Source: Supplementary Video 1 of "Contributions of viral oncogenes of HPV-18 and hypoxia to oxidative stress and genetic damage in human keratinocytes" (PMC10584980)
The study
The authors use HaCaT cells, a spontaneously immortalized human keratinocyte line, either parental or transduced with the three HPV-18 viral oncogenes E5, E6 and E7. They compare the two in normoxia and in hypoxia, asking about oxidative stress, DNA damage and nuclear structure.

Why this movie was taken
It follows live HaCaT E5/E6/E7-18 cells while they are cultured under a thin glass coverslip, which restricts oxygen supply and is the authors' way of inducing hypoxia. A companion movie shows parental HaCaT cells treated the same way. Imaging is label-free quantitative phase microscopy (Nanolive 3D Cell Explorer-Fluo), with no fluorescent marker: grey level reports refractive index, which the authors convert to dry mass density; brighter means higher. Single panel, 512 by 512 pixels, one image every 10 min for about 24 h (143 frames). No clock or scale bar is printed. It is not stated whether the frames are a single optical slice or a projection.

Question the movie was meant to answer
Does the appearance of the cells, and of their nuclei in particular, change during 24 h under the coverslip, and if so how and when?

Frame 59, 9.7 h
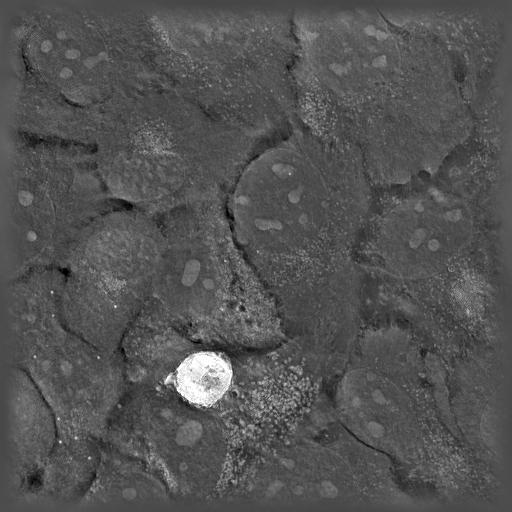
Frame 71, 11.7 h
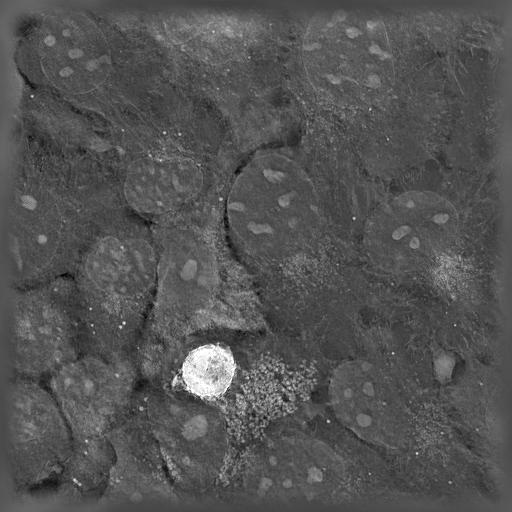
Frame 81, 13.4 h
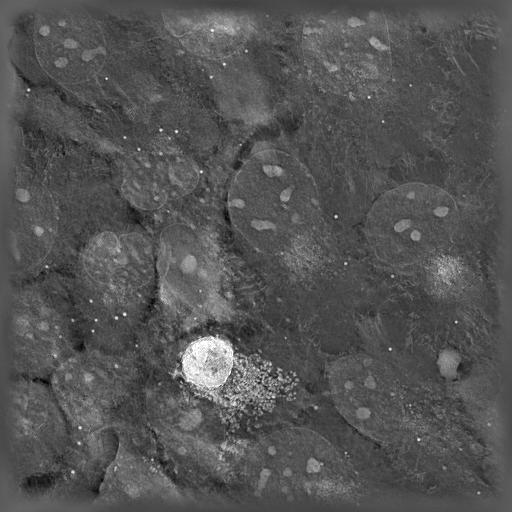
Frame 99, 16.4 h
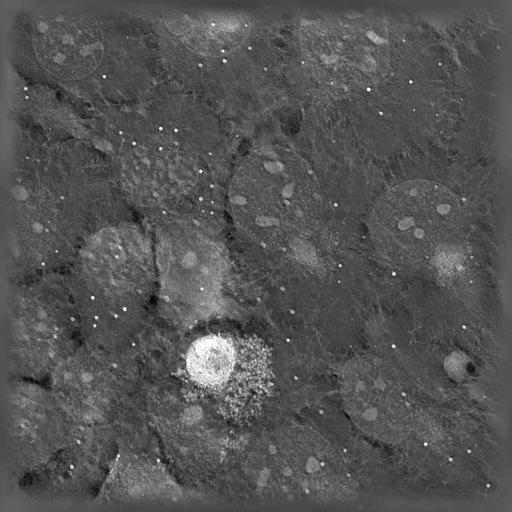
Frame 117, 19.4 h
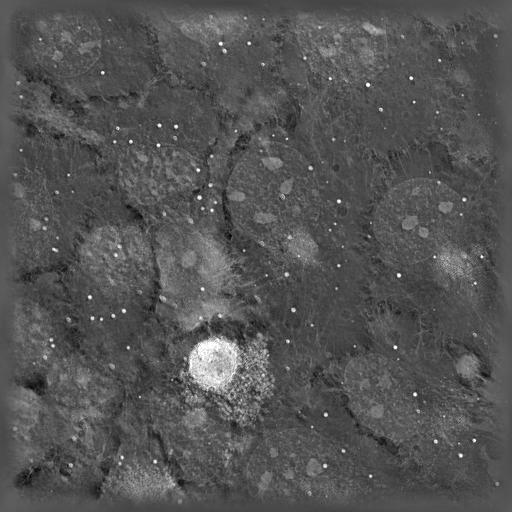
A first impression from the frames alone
Dense round particles appear first near recently divided cells, then sheet-wide. Frames: the first sharp, dense particles (9.3-10.0 h) lie mainly in the edge cells and the lower daughter of the 8.8 h division. By 12.2 h several surround the upper daughter. The undivided right-hand cells gain many only later, and over a hundred are in view by about 20 h. The notes report the rise but not this spatial order. Knowledge: hypoxia and quiescence can promote lipid-droplet storage. Inference: cells that have just divided may store lipid earlier, or an oxygen or nutrient gradient may run across the field. One field cannot separate these.

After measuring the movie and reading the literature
Dense dots appear earlier in some recently divided cells
In one field of skin cells kept under a glass coverslip, small dense dots that may be fat droplets built up earlier in both daughters of one clearly seen division than in most neighbouring cells, but one division cannot show that dividing was the reason.

What could not be tested comes first. There is one field, one division with two cleanly traced daughters, no lipid stain, no normoxic movie and no z-stack. Why some cells fill first is therefore open.

HPV-oncogene keratinocytes under a coverslip slowly gain round, dense dots in their cytoplasm. Tracked dots go from 1 at frame 49 to 13 at frame 65, 80 at frame 81 and 186 at frame 129. Single dots are visible by eye already at frames 42-48, earlier than first reported and before the 8.8 h division.

The order among cells is there, with exceptions. At frames 66-69, 4 of 5 territories of cells judged recently divided hold 2.8-3.5 persistent dots per 10,000 square pixels; 8 of 8 comparison territories hold 0.8 or fewer. With the loosest detector the same 4 of 5 cross threshold at frames 62-65, before all eight comparison cells (71-92). The fifth recent cell does not lead, stricter settings bring the lower daughter level with one comparison cell, and two granule-rich territories set aside were as high as the daughters. Only the two daughters of the 8.8 h division are securely identified; the other three rest on tracing by eye.

Does division cause it? Probably not as a clock. Cells attributed to a division near 4.5 h and those born at 8.8 h rise at about the same time, if that lineage is right. Parental cells also fill with dots, in greater number, with no mitosis noticed in the frames sampled, though their granular cytoplasm inflates counts. Position remains possible: dots start earlier in the left third, weakly (rho 0.19), but two comparison cells on that side lag by 12-17 frames. Cell thickness, inherited spots and chance differences between neighbours are not excluded.

The dots brighten and widen, though image sharpness also rises during the movie. Early dots move with or within cells, against dirt on glass. Lipid is likely by analogy with stained holotomography, not shown.

The paper's Fig. 4A already pictures such dots in hypoxia in both lines and few in normoxia, while the passages read discuss nuclear dots. Nearest opened work, PMC4390155, reports hypoxic lipid droplets at an endpoint; cell-cycle variation is known, with a peak in S phase. What remains is a small within-field order around one clean division, best read as cell-to-cell variation in a known response until repeated.

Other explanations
1) Chance cell-to-cell or clonal difference in one patch: about 0.35. For: one field, one clean division, adjacent early cells. Against: nothing decisive.
2) Cell shape and optical section: daughters may be smaller and thicker so that one slice cuts more particles; about 0.25. Neither thickness nor true outlines were measured. Per-territory counts also differ (upper daughter 4.5, right 1.8, lower right 1.5 at f66-69), so area alone does not explain it.
3) Position under the coverslip: about 0.2. For: rho 0.19 and an earlier left third; gradients of oxygen and pH under coverslips are known. Against: two comparison cells on the left (left edge, upper left) lag the daughters by 12-17 frames, and no trend in the parental movie.
4) Inheritance of spots from the mother: about 0.1 as the main cause. Spots are visible in the mitotic cell and may account for the first few, not the continued rise.
5) Debris or precipitate on glass, or focus: under 0.1. Early particles move with or within cells. Late ones hardly move, and the cell-free test cannot be made. The residual-jitter measurement is too crude to help.

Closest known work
Nearest opened: PMC4390155 (passages read). Same: hypoxia raises neutral lipid droplets through HIF-1 and lipin-1. Differs: Nile red at a 24 h endpoint in HeLa and smooth muscle cells, no order among cells. Left as new: only the within-field order, seen around one clean division.
PMC6469922 (opened): droplet number varies with the cell cycle in NIH 3T3, highest in S phase, and droplets polarise before division; this does not predict an early G1 lead.
PMC6922317 (opened): holotomography with droplets checked by BODIPY; oleic acid, not hypoxia.
PMC7769172 (opened): oxygen and pH gradients under a coverslip in kidney cells; no droplets in the passages read.
PMC5739538, PMC12196323 (abstracts only): hypoxic droplet accumulation in cancer cells.

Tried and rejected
Simple blob count: mixed with granules and nucleoli. First detector script: no output. Jitter after drift removal: nearest-neighbour matching unreliable with sparse spots. Three granular or dead-cell-affected territories dropped from the comparison; two of these ran against the order as counted. Left-right gradient as sole cause: weakened, not excluded. A division-timed clock: weakened, conditional on lineage. No further test was added at this revision: the remaining call budget was kept for filing.

